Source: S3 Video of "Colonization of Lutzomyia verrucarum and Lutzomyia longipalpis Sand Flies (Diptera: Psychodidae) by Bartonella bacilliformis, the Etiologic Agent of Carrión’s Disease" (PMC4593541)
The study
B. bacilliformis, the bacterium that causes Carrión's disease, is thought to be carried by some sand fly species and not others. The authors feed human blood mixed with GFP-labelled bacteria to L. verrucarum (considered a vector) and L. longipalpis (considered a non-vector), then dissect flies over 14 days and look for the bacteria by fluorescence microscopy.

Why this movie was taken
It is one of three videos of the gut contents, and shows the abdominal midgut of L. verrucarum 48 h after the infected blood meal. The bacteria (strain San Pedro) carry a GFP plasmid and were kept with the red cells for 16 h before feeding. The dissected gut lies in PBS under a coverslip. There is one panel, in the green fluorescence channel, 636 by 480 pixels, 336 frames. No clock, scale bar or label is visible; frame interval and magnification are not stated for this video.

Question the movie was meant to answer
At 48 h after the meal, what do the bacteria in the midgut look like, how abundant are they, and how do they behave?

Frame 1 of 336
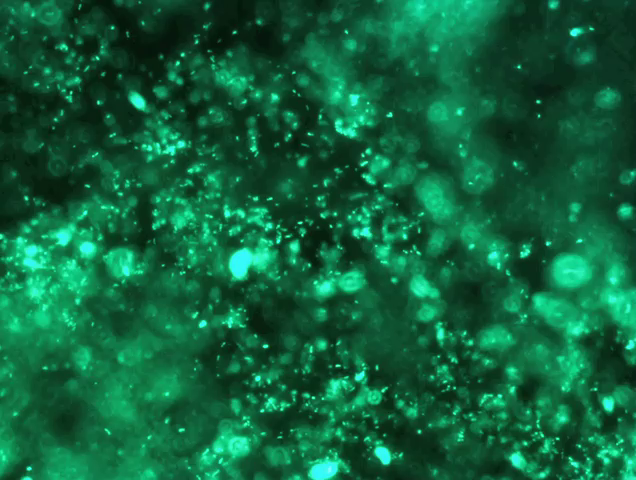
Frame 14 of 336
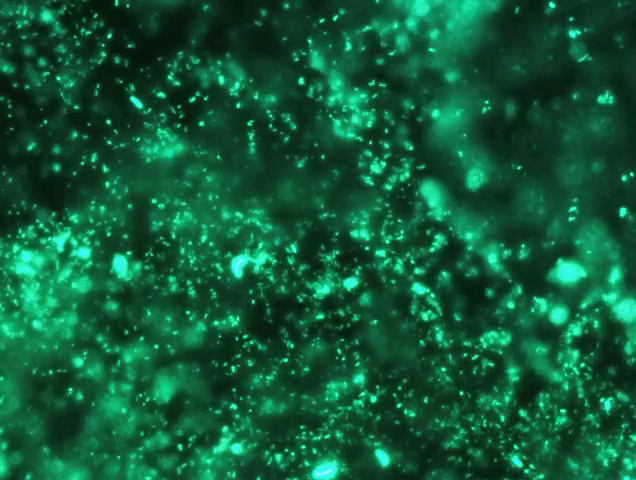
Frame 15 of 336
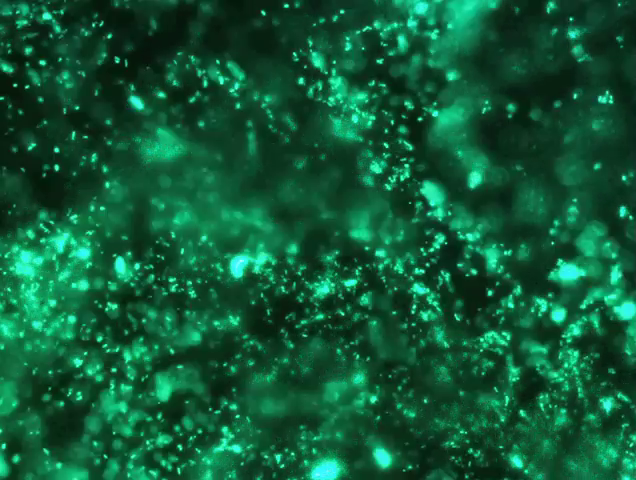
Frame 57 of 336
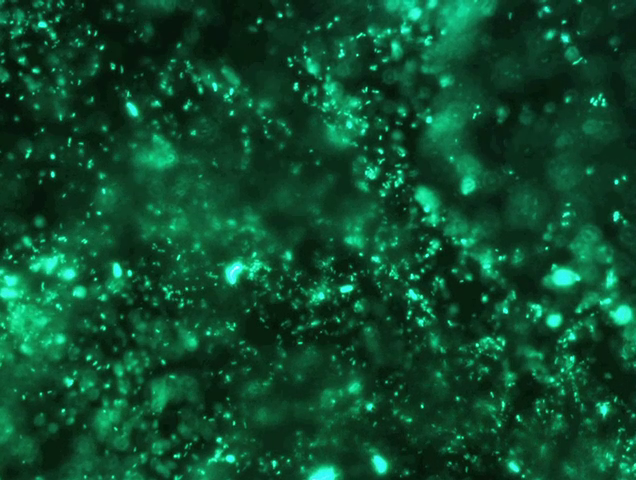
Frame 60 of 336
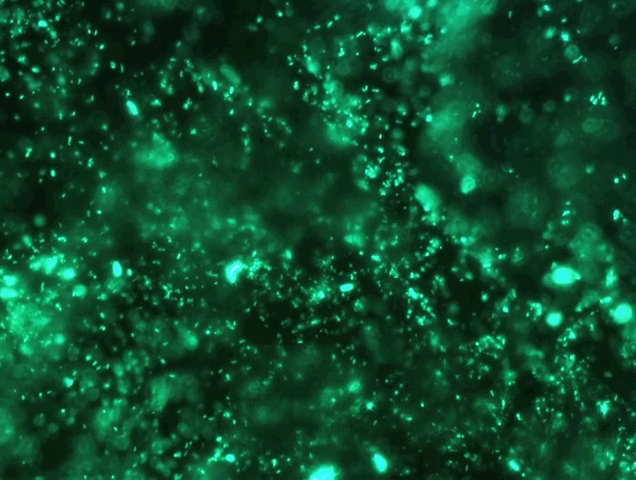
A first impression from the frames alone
Rods at 48 h hold their places, without swimming or visible Brownian jitter. Seen: in every still stretch (for example frames 57-60, 81-135, 137-165, 319-336) recognisable rods keep their spacing from near neighbours and move only with their surroundings. In the study's 24 h films, as noted earlier, some rods swim along curved paths and many others jitter. Established: micron-sized cells loose in watery fluid jitter whether alive or dead, and B. bacilliformis is flagellated. Inference: loss of motility or death alone would not remove the jitter, so most cells are probably stuck to debris, to each other or to a matrix, or embedded in stiff, partly digested blood. A change from swimming to held cells could help bacteria avoid excretion, or could simply mean they are trapped in waste. Each time point is one film, and frame interval and magnification are not stated.

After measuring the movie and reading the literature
Gut bacteria nearly motionless at 48 h
In one fly gut filmed two days after the blood meal, about 98 of every 100 tracked bacteria showed no clear swimming or jitter, as the authors had already said in words, although a few moved, all crept slowly, and why they are still was not tested.

First, what the film cannot show: why the bacteria are still. There are no beads, dilution or viability data, and the one mechanical test I could run did not support rigid holding. Residual motion keeps growing, from about 0.35 px over 8 frames to 0.99 px over 32, and a local deformation fit does not remove it. The cells creep, or layers slide past one another.

What is seen is strong on short times. In this single L. verrucarum gut at 48 h, 124 of 5062 tracks moved by more than 0.7 px per frame, against 110 of 125 in the 24 h film of the same species. Planted spots with known jitter were recovered correctly in the crowded 48 h frames, so crowding does not hide the jitter seen at 24 h.

Three results narrow the claim. A few cells do move: 11 of 3801 tracks meet a strict rule, and four events are clear by eye, including a rod that glides about 44 px in a straight line past still neighbours and then stops. At 24 h one of two sites in L. longipalpis was mostly still too, with 139 of 546 tracks mobile and the same median step as at 48 h. So site or preparation may matter as much as time. And the stillness was sampled in at least two focal planes, not through the whole depth.

The reader's argument that lost motility or death would not stop Brownian jitter is sound as established physics. It makes physical restraint likely, about 0.8, but attachment, stiff digested blood and very viscous contents remain open. A frame-interval difference large enough to explain the contrast would be roughly sixty-fold, which is unlikely but unrecorded (inference). The proposed benefit, avoiding excretion, is untested.

The authors already report the main point, citing this video: at 48 h motility is significantly decreased and bacteria appear adherent to the peritrophic membrane and immobile. Fig 3 shows them banked there. Adherence at 24 h is also described. Left as new are the numbers, the missing jitter and the rare movers. Non-motile adherent phases are known for Lyme spirochetes in ticks and gelatinous entrapment for plague bacteria in fleas. The finding is real in this film but mostly already in print.

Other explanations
1) Very viscous but fluid contents, cells not attached. For: no plateau, slow growing residuals. Against: a rod travels at up to 4.4 px/frame in it. About 0.25.
2) Loss of flagella or death in watery fluid. For: the paper's non-motile account and the stationary-phase change. Against: jitter should persist. About 0.07 as the sole cause; may accompany restraint. Live cells were cultured from L. longipalpis from day 3, not from this species.
3) Frame interval or magnification. Interval is unstated; the S3 caption gives no magnification. For diffusion to match S1 the interval would need to be roughly 60 times shorter (inference). Sharpest-spot major axis 4.1 vs 4.7-5.0 px. About 0.05.
4) Codec or linking artefact. Against: injection, no duplicate frames, movers survive. About 0.04.
5) Site, coverslip pressure or gut region rather than time. For: 24 h S2 has a mostly-still site with the same median step. Against: nothing decisive. About 0.5 as a major contributor; compatible with restraint.

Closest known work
Nearest: PMC4593541 (source, opened): same film, same conclusion of immobility and adherence. Left as new: only numbers, the missing jitter, and rare movers.
PMC3280991 (opened in passages): Lyme spirochetes in feeding tick midgut pass through a non-motile adherent phase, with the midgut cited as inhibiting motility; same kind of state, different organism.
PMC7185726 (opened in passages): plague bacteria entrapped in a gelatinous mass in the flea foregut; same kind of entrapment, different site.
PMC6434794 and PMC7717549 (opened in passages): Carrion's disease review and B. bacilliformis RNA under sand-fly-like conditions; no motion measurements found.
Searches gave nothing closer.

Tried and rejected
Dropped from my first version: 'neighbours deform together like a soft solid', because the affine fit did not reduce the residuals. Narrowed: the depth claim. Only some stretches share few in-focus cells (frames 5 or 50 vs 152: 0.03-0.14, mirror chance 0.04-0.06); others overlap strongly (100 vs 127: 0.53-0.63), so at least two planes were sampled, not a full depth series. Rejected: linking bias, duplicated frames. Transient-spot counts (0.6-2.6% of spots at 48 h vs 10-28% at 24 h) agree in direction but carry edge and focus contamination. Several high-rms 48 h tracks are defocused discs or layer shear, not moving cells. With a looser cut of 0.35 px, 1027 of 5062 tracks at 48 h exceed it versus 122 of 125 in S1, so the size of the mobile fraction depends on the cut. Frame interval could not be recovered.

